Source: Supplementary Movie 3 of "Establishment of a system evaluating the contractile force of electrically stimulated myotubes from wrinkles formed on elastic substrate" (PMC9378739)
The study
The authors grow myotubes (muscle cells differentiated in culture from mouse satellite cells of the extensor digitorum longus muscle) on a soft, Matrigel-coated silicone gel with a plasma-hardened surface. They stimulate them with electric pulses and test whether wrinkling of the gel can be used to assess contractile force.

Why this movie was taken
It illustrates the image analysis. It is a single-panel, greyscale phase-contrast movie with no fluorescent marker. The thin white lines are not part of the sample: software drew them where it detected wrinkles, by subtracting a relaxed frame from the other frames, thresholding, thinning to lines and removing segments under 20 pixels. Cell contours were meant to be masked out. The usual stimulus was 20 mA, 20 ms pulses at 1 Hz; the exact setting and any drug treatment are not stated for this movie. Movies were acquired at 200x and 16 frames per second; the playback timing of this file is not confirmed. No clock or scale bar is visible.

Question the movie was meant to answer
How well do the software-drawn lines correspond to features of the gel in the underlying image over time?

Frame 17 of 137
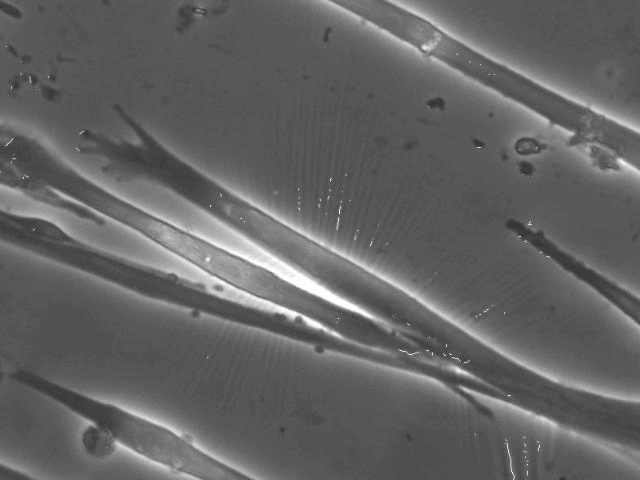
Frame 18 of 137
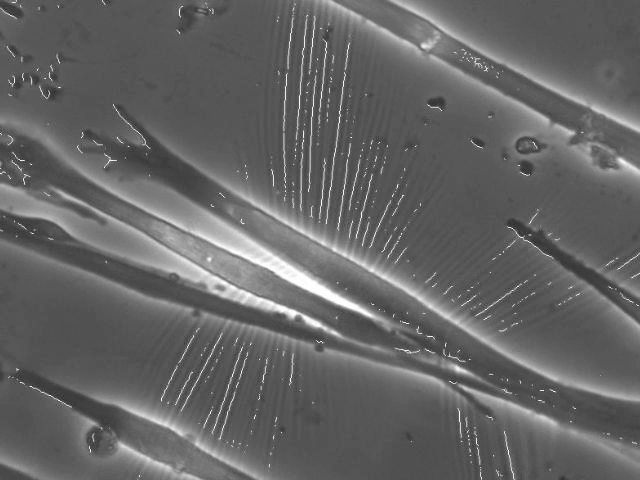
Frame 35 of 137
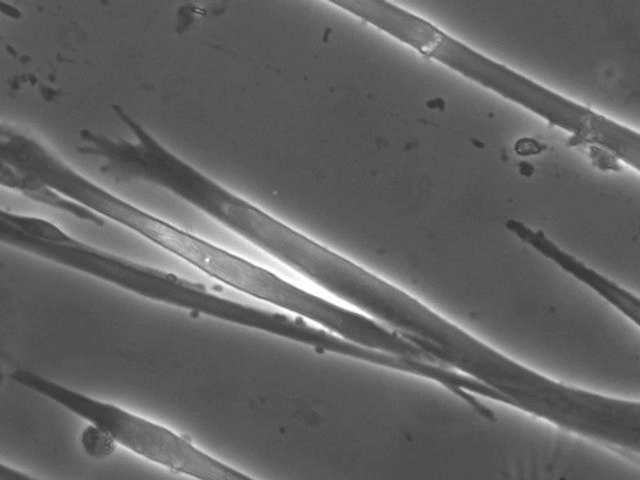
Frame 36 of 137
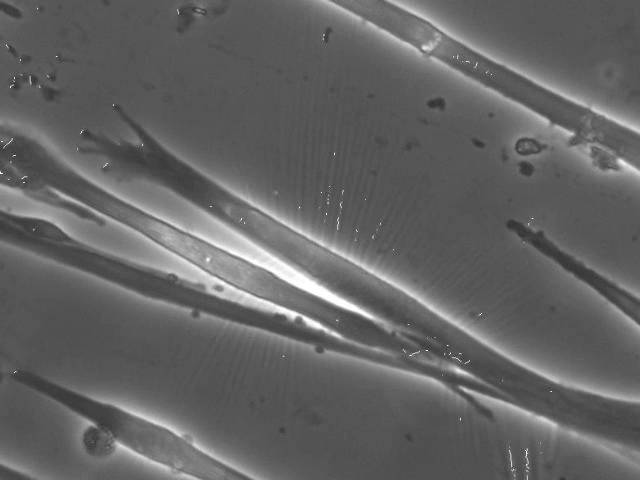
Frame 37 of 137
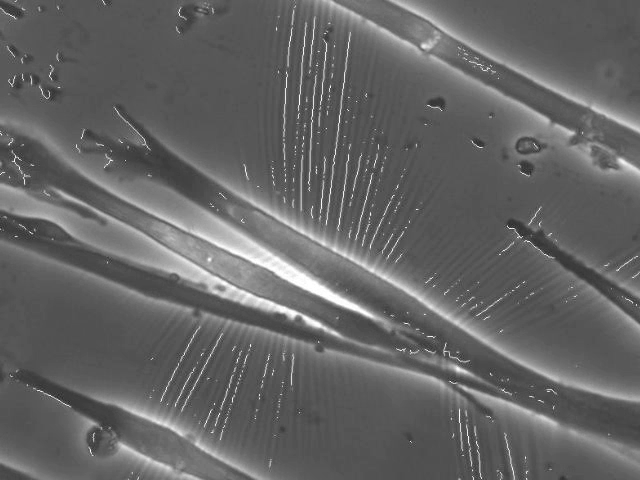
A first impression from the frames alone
Resting ridges here lead the twitch, then hand compression to their neighbours. Seen: faint ridges persist at rest in the same places, and the best-traced ones are among the first marked at onset (17, 36, 55, 93, 130). As contraction becomes full, the outermost ridge flattens slightly or its trace fragments while ridges closer to the junction deepen (93-94, 130-131). Local wrinkle signal therefore falls while bundle force rises. Inference: pre-creased skin buckles first and then unloads as the strain field rotates or shifts. Resting tension is the alternative to creasing. It matters because this is the most sensitive patch at onset but not a monotonic force gauge.

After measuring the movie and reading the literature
Resting gel wrinkles flatten during a muscle twitch
In one field of view, the outermost of the gel wrinkles already visible at rest beside a twitching muscle-cell bundle flattened close to the bundle in 7 of 7 beats, while wrinkles nearer the bundle's junction deepened; the cause is untested.

What is missing comes first. Gel strain could not be measured, there is no myosin block or cell removal, nothing below the frame is visible, and no second field shows the effect. The cause is therefore inference, from one patch and seven twitches of one recording.

A soft gel with a hard skin wrinkles where it is compressed. Below the junction of a twitching myotube bundle, some wrinkles exist at rest. To avoid being misled by the drawn lines, I measured Supplementary Movie 1, which is the same recording without them.

The observation holds. In 7 of 7 beats the outer wrinkles, close to the bundle, persist in the first twitch frame and then flatten: mean contrast goes 2.44, 2.67, 1.10, 0.79, 0.70 and recovers by seven frames. Neighbours toward the junction rise from 0.36 to 2.54. The early lead belongs mainly to the next ridges in: the second box reaches its mean maximum in the first frame, though in only about 5 of 7 individual beats. Flattening is not complete: faint pieces remain after the peak, and farther from the bundle one ridge is only reduced. The patch as a whole does not lose signal. Outer contrast differs between rise and fall without overlap, while inner ridges show no such difference, so a general gel lag is a poor explanation.

The interpretation is partly supported. A fixed crease alone fits poorly, because resting contrast once swelled and faded between beats with no change in the upper fan, clearly in 1 of 6 intervals. Against this, resting contrast correlates moderately with the upper fan (0.57). Fits to the resting ridges meet below the frame in 7 of 7 pre-beat averages, an extrapolation from short stubs that suggests an outside source.

A shift of strain fits best. The bundle beside the patch is drawn about 3 px toward the junction at x520-535 but hardly moves beyond x580, so this segment lengthens. But some lengthening is already present in the first frame, when outer wrinkles persist, so stretch alone does not account for the timing. An off-frame cell pulling slightly earlier remains a real alternative.

The paper reports total wrinkle length only; Figs 1 and 3 crop much of the patch, and relaxed-frame subtraction hides wrinkles already present. The nearest paper opened, PMC9010416, gives the ordinary physics: amplitude depends on strain beyond a threshold. What is left as new is this local case in a myotube twitch. Its practical weight is modest, because the patch is small beside the main fans.

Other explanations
1) Off-frame cell or attachment pulling earlier, then outweighed by the bundle (about 25%, may coexist). For: convergence below the frame 7/7, unpaced swelling, early peak, outer/second hysteresis. Against: nothing below the frame is visible.
2) Permanent pre-creased skin buckling first (about 10% alone). For: ridges keep their places, and faint remnants persist at peak. Against: outer band loses most contrast in 7/7 beats and resting contrast changes between beats. Not excluded as what fixes ridge position.
3) Slow gel or muscle relaxation explaining the history dependence. For: lower-left fan is still raised at +6 frames (2.46 versus 2.07). Against as a general cause: inner ridges show no hysteresis on the same comparison. Does not explain flattening while contraction rises.
4) Line-drawing artefact: rejected for the flattening, which is in unmarked Movie 1. Lines are affected: relaxed-frame subtraction hides ridges already present, and line pixels in this patch also appear late in the twitch (frames 80-83).
5) Motion, focus or halo change (under 5%): 1-2 px against about 13 px ridge spacing.

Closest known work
Nearest opened: PMC9010416, wrinkle force microscopy (passages): wrinkles run perpendicular to the force dipole, length rises with traction, amplitude follows (strain/critical strain - 1)^1/2. Same: compression beyond a threshold makes wrinkles, so prewrinkled skin responds first and unloaded skin flattens. Left as new: standing wrinkles beside one segment of a twitching myotube bundle being lost as other wrinkles grow, 7/7 beats in one field. PMC9378739 (opened, source): total wrinkle length as force index (r = 0.64), no per-region analysis. PMC3962205 (not opened, abstract): tensile loads smooth wrinkles in hard skin on a soft base. PMC9565707 (not opened, abstract): effects of deformation history on wrinkle patterns. Searches of titles and abstracts returned no report of this in myotubes; that is not proof of absence.

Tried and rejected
First tracking script failed on an unsupported argument; template matching used instead. Gel landmark at (150,65) untrackable (match about 0.7), dropped. Gel strain from landmarks: only two usable spots near the patch. Resting contrast versus bundle motion: weak (dx correlation 0.08-0.37); 0.82 with the nearby gel spot, but ridges cross that template, so not independent. Drawn-line pixel counts are noisy in this patch and not used as evidence of flattening. Movie 4: no obvious resting ridges by eye in a filtered image, so no independent test. No separate test of video-compression effects on the between-beat swelling beyond the flat blank-gel reading.

